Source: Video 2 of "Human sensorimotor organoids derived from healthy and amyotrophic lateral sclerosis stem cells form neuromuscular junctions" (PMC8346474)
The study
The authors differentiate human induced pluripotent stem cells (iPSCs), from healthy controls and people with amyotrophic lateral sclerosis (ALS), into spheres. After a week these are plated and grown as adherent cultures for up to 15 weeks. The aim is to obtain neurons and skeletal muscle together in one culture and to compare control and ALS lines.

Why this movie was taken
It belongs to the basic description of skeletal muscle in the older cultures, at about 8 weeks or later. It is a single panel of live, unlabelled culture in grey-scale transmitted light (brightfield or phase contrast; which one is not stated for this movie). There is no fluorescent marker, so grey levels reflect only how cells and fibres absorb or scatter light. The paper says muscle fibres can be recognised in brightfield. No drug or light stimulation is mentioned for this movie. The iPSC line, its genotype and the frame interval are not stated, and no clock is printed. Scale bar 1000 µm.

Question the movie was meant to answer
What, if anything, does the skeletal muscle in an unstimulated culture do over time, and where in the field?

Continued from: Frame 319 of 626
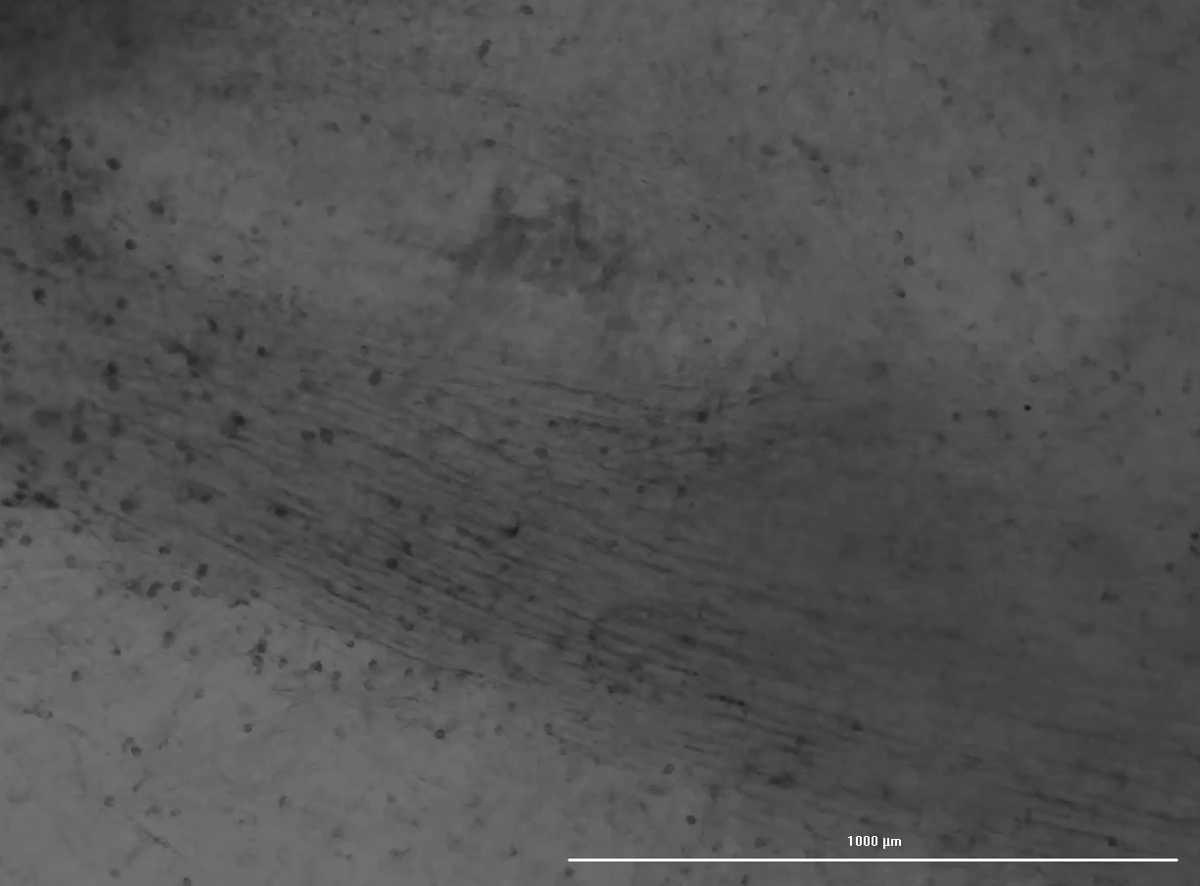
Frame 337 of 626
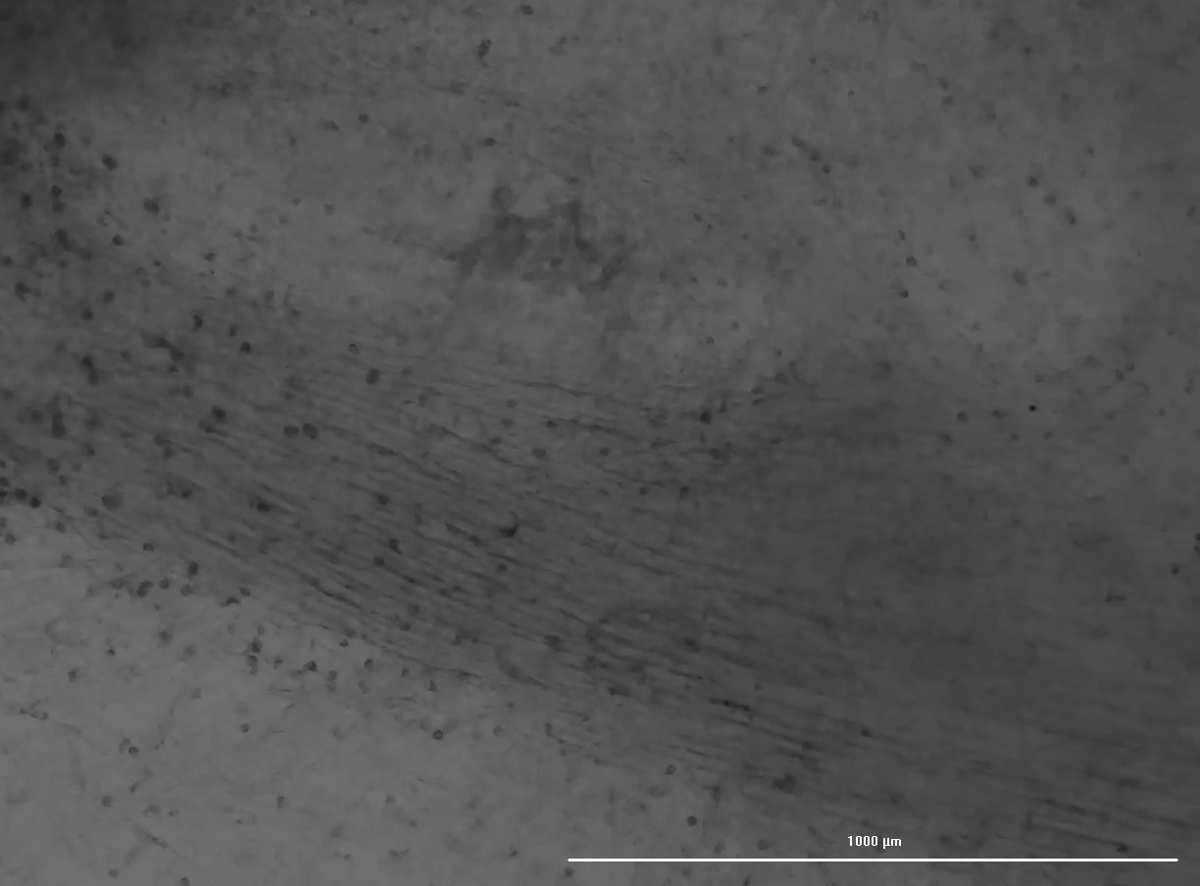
The tract is still relaxing, and the release quickens toward the end of the interval without any visible renewed pull. Core cells at the crowded end slide another 25-33 µm outward along the fibres, starting at about 1 µm per frame and reaching roughly 2-2.5 in the last few frames. The flank cells beside the fanned-out end return about 8-10 µm and the lower fibres there about 15-19 µm the other way. The crescent-shaped cell moves only a few micrometres, and the stretch from it to the core pair lengthens by about 7-8%, while upper- and lower-edge cells follow by only about 4-14 µm.

By summing steps, the core has regained about half of its second-contraction displacement, so some fibres probably still hold tension. The uneven, late acceleration again argues against passive creep alone. It fits falling calcium and detaching cross-bridges, with remaining sarcomeres giving way to the stretched surroundings, or progressive drop-out of active fibres. It is still several times slower than the first recoil, so the abrupt fast phase seen in isolated muscle has not clearly appeared.

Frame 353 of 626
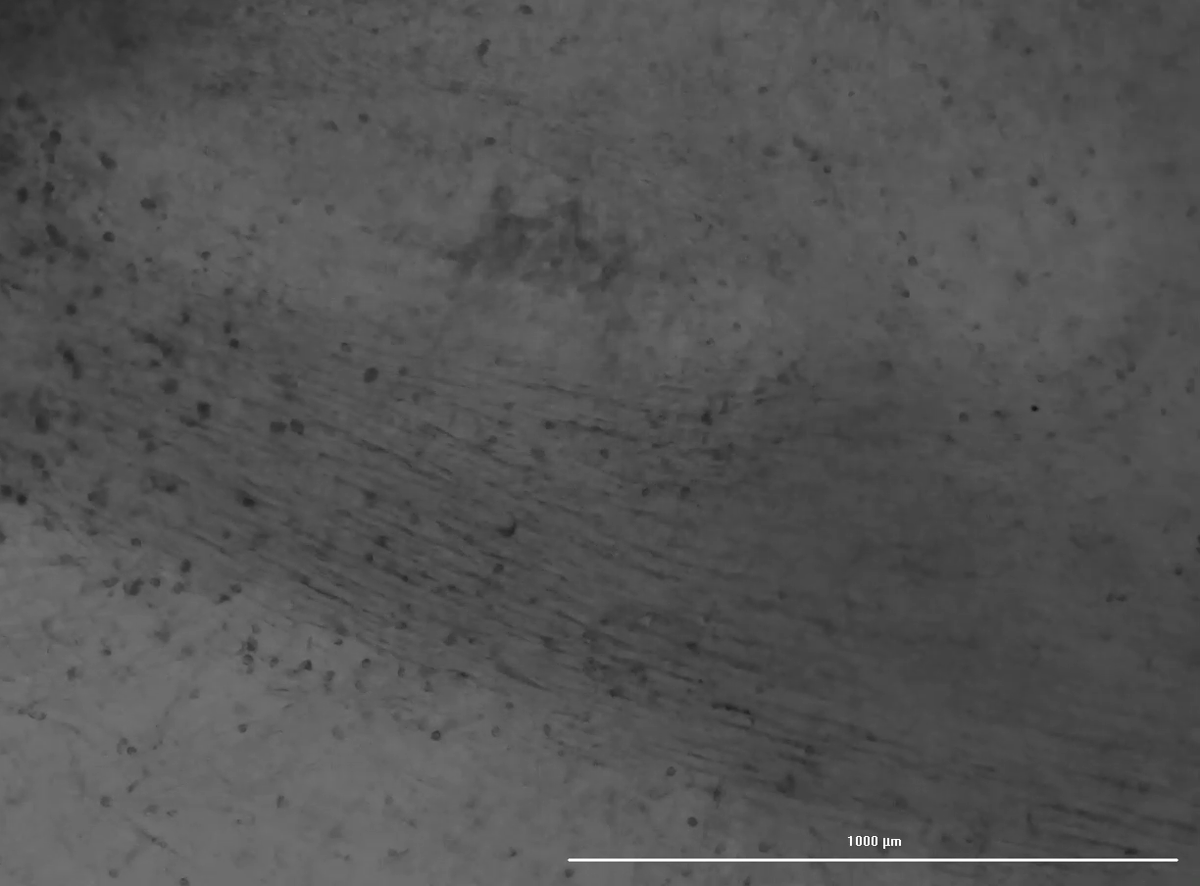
The tract keeps lengthening at a steady pace below its last burst, so the quickening at the end of the last interval did not grow into a fast recoil. Core cells at the crowded end slide about 22-30 µm outward along the fibres, at roughly 1.2-2 µm per frame throughout, without a clear trend. The flank cells beside the fanned-out end return only about 3-4 µm, and the tract's lower fibres there about 6-10 µm. The stretch from the crescent-shaped cell to the core pair lengthens by about 5%.

By summing steps, the core has regained roughly 60% of its second-contraction displacement. A burst that subsides into a steady release suggests that one group of fibres let go quickly while the rest lost force gradually, as calcium falls and cross-bridges detach; recoil of the stretched surroundings supplies the movement. Alternatively, some fibres may still be excited and resisting. The frame 319 suggestion of an approaching fast phase now looks less likely. No renewed pull is visible.

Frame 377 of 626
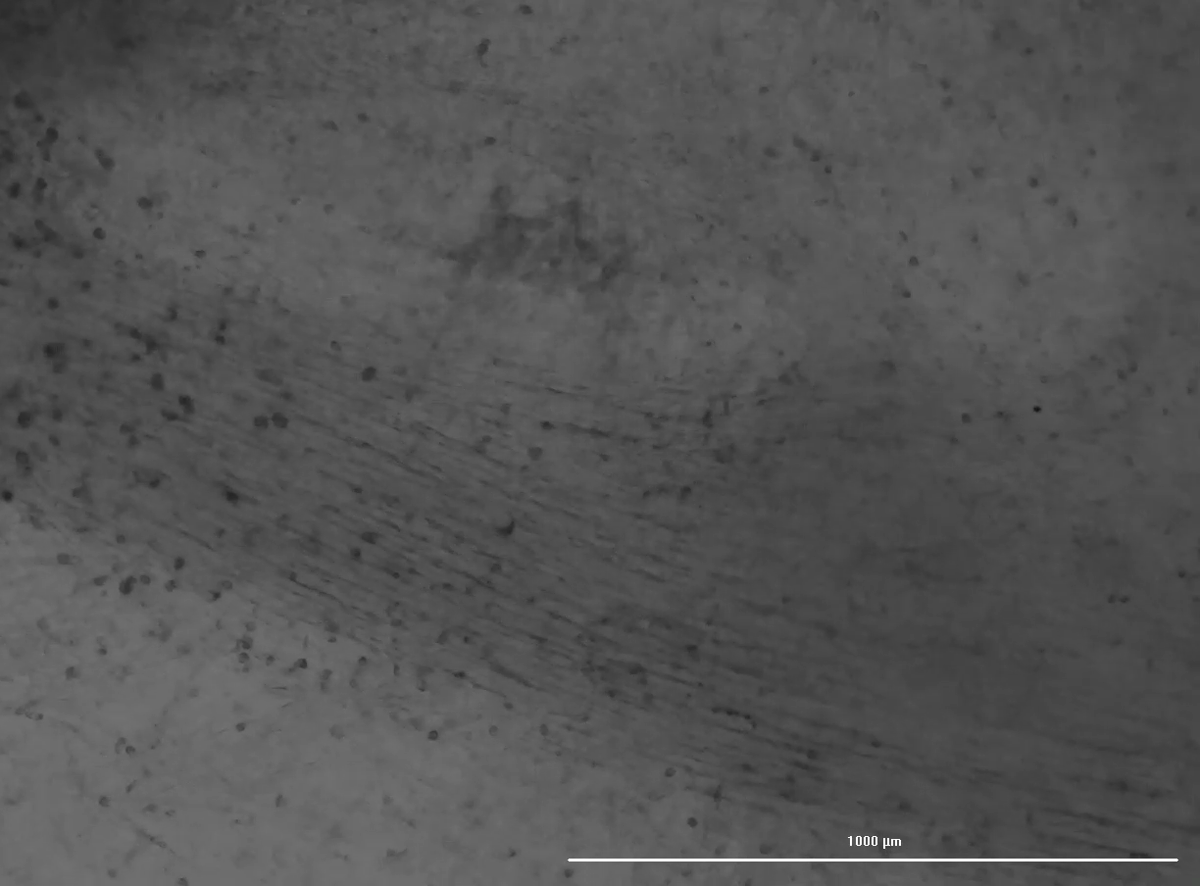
The tract continues its slow return to length and loses speed as it goes, with no renewed pull visible. Core cells at the crowded end slide about 27-30 µm outward along the fibres, at roughly 1.5-2 µm per frame early on and less than 1 by the end. The flank cells beside the fanned-out end return only about 4-6 µm and the lower fibres there about 8-13 µm the other way. The crescent-shaped cell shifts a few micrometres toward the crowded end, and its distance to the core pair grows by 5-6%. Lower-edge cells follow by just 4-12 µm.

By summing steps, the core has regained about three-quarters of its second-contraction displacement. The slowing favours passive recoil of the stretched surroundings, with few cross-bridges still attached, over a large group of fibres still firing. Low residual calcium or weak activity in some fibres could produce the same tail. That the slow phase has undone most of this contraction shows that the sustained shortening, too, was largely reversible.

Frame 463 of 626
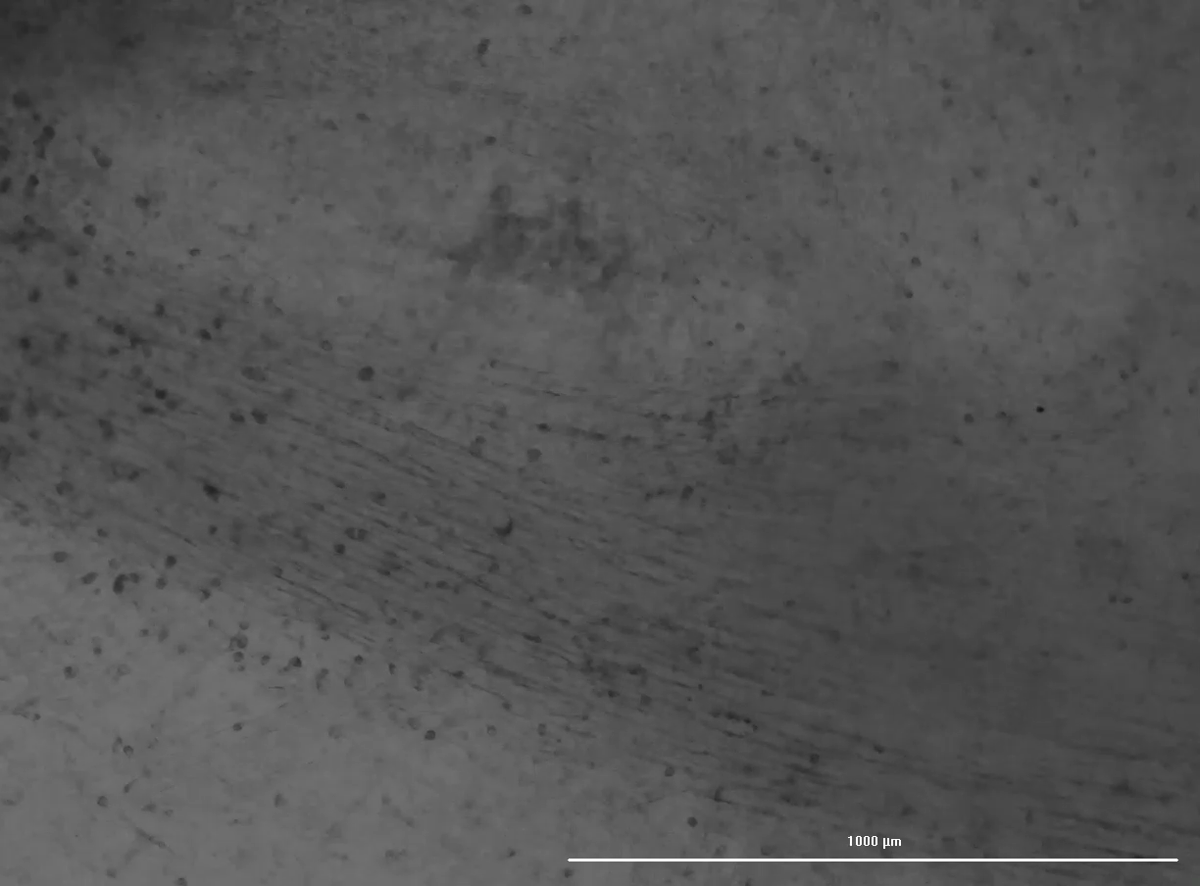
The tract settles back to rest: its lengthening fades away smoothly, and the second contraction is now essentially undone. Core cells at the crowded end slide about 25-36 µm outward along the fibres, roughly half of it in the first 14 frames at about 1 µm per frame, then at around half that rate, and almost not at all after about frame 420. Cells at the fanned-out end return about 5-10 µm the other way. The crescent-shaped cell shifts only about 4 µm, and its distance to the core pair grows by 7-8%.

This steadily decaying approach, with no visible renewed pull, strengthens the case for passive viscoelastic recoil once most cross-bridges have detached. Calcium is probably near its resting level and excitation has probably stopped, although waning residual activity could leave a similar tail.

By summing steps, the core has probably regained nearly all its displacement, so attachments and fibres seem largely intact. The muscle now appears silent, but its earlier spontaneous firing shows that silence need not mean loss of excitability.

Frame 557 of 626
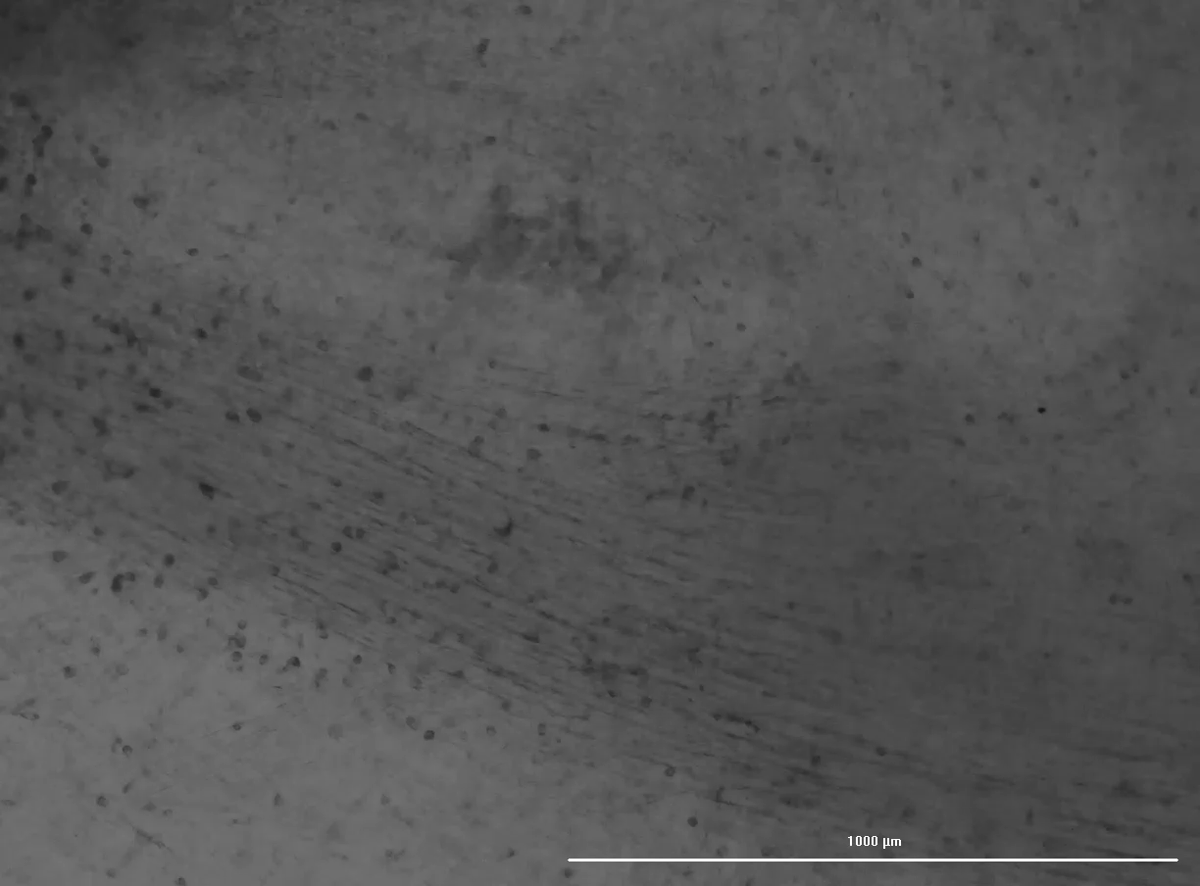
The muscle tract stays quiet, with only the last trace of relaxation left. Core cells at the crowded end creep about 8-10 µm further outward along the fibres over 94 frames, roughly 0.1 µm per frame, and those beside the fanned-out end about 2-4 µm the other way. The crescent-shaped cell hardly moves, so its distance to the core grows by only 1-2%. The return was therefore not quite finished at the last note.

No renewed pull is visible at the moments sampled. Such a slow, opposed drift fits passive viscoelastic recovery of fibres and surrounding tissue after cross-bridges have detached, though a trace of residual tone cannot be excluded.

The second large contraction began within about 50 frames of the first, yet none has followed during this much longer pause. That argues against a regular pacemaker at that interval and suggests intermittent, clustered activity. Bursting motor neurons or irregular muscle firing could both produce it, and two contractions are too few to define a pattern.

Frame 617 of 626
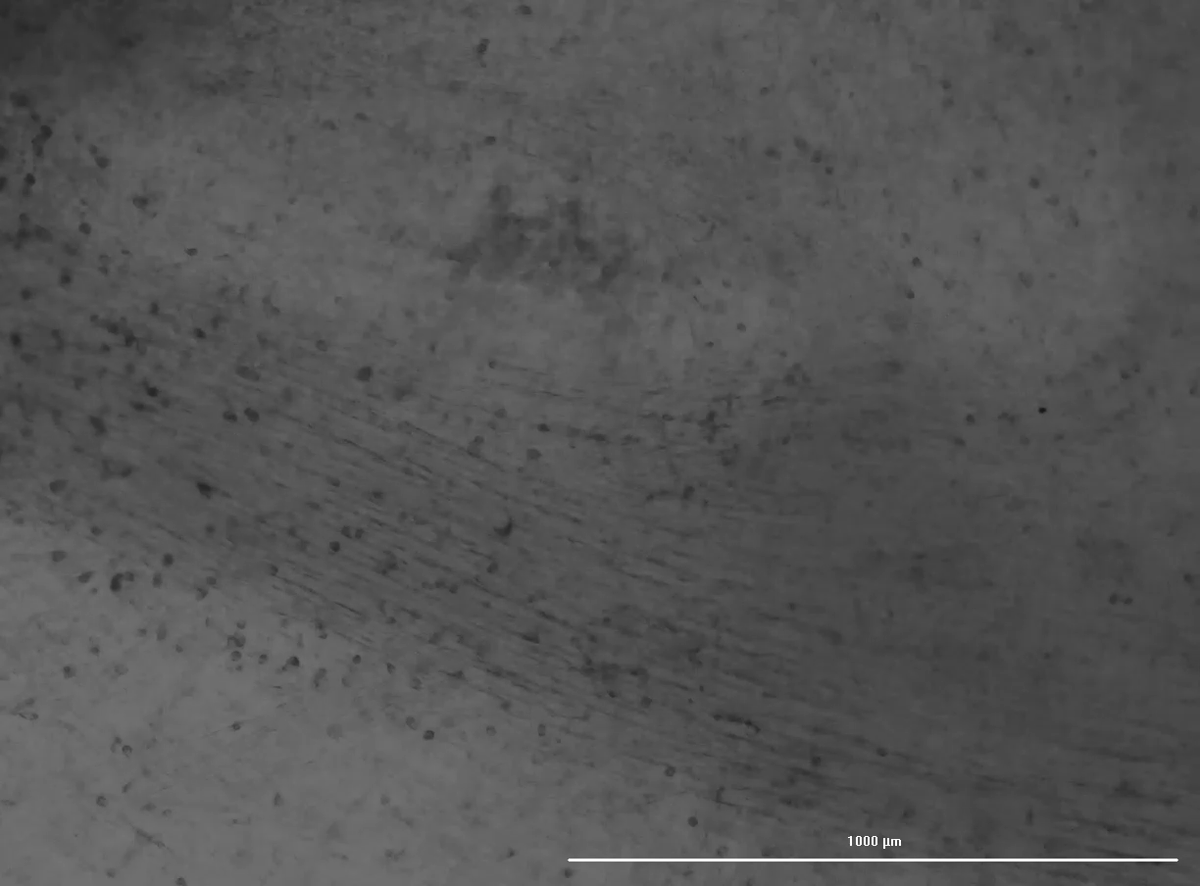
The muscle tract remains quiet and is now almost fully settled, with no renewed contraction at the moments sampled. Core cells at the crowded end creep only about 3-6 µm further outward along the fibres over 60 frames, less than 0.1 µm per frame. The crescent-shaped cell and those beside the fanned-out end stay in place within measurement error. What remains is probably the last viscoelastic recovery of fibres and surrounding tissue, with calcium near its resting level and few cross-bridges attached, though slight residual tone is possible.

About 400 frames have passed since the second contraction's last visible pull, which strengthens the case for clustered, intermittent activity over a regular rhythm. The fibres may be in the quiet phase between bursts, whether of motor-neuron input or of their own firing. Fatigue or slow recovery of excitability could also prolong the silence; only another contraction would show that they can still respond.

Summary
The culture holds a band of parallel fibres, probably skeletal myotubes fused from iPSC-derived progenitors. When such fibres are excited, calcium leaves the sarcoplasmic reticulum and myosin pulls on actin, so cells riding on the tissue report shortening. The tract rested until about frame 135, when the mid-tract slid by some 2 µm; by frame 141 a stronger pull had begun beside the fanned-out end. It spread through the tract by frame 145, peaked near 149 and was about 70% undone by 159. A weak pull, with the mid-tract sliding about 15 µm toward the crowded end, interrupted relaxation before frame 185. A second strong contraction began by 189, grew in steps to a larger peak near 225, then relaxed slowly, essentially ending after about frame 420. No contraction was visible after that, through frame 617. The slow return probably combines waning activation, falling calcium and elastic recoil. Core cells end about 25-30 µm short of their frame 1 positions, so the second contraction was undone but full return to the starting length was not. Real durations are unknown.

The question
The muscle contracts and relaxes without any stated stimulation, in two strong episodes and a weak one between them; the second strong one began before the tract had fully returned to its first length. The movie answers this clearly: frames 1-129 show rest, 141-149 and 189-225 shortening, and 153-159 and 229-463 relaxation. Location is also clear. Both ends converge on mid-tract: core cells at the crowded end travel up to about 215 µm, the lower fibres at the fanned-out end up to about 115 µm, and cells in the flank above those about 60 µm. The paler area below follows by 40 µm or less and the clump by a few, as passive tissue would. The movie answers only partly which fibres generate force, because active and dragged tissue look alike. It cannot show whether motor neurons or the muscle itself start the activity, nor its rate or regularity.

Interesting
First, the two contractions relax differently: the first recoils mostly within ten frames, the second over more than 200. Repetitive firing could have summed into an unfused tetanus, or calcium clearance could have slowed. I am confident of the difference, not the cause. Calcium imaging with electrical recording, before and after blocking acetylcholine receptors, would separate nerve drive, muscle firing and clearance.

Second, shortening is uneven along the tract. From the crescent-shaped cell to a core cell, the tissue shortens by about 40% at the second peak; along the lower fibres toward the fanned-out end, by about 10-17%. Active fibres may be denser on one side, or attachments may differ. The asymmetry is fairly certain, though both sides clearly contract. Traction-force mapping, then staining for sarcomeres and neuromuscular junctions, would test this.

Third, the stretch to that core cell remains about 5% shorter at frame 617 than at frame 1. Core cells already lay about as far inward just before the second contraction, then returned to nearly the same place. That hints at lasting tissue rearrangement during the first contraction rather than tension left by the second, though residual tone could also explain it; confidence is moderate. Longer recording with a myosin inhibitor would show whether it is active.

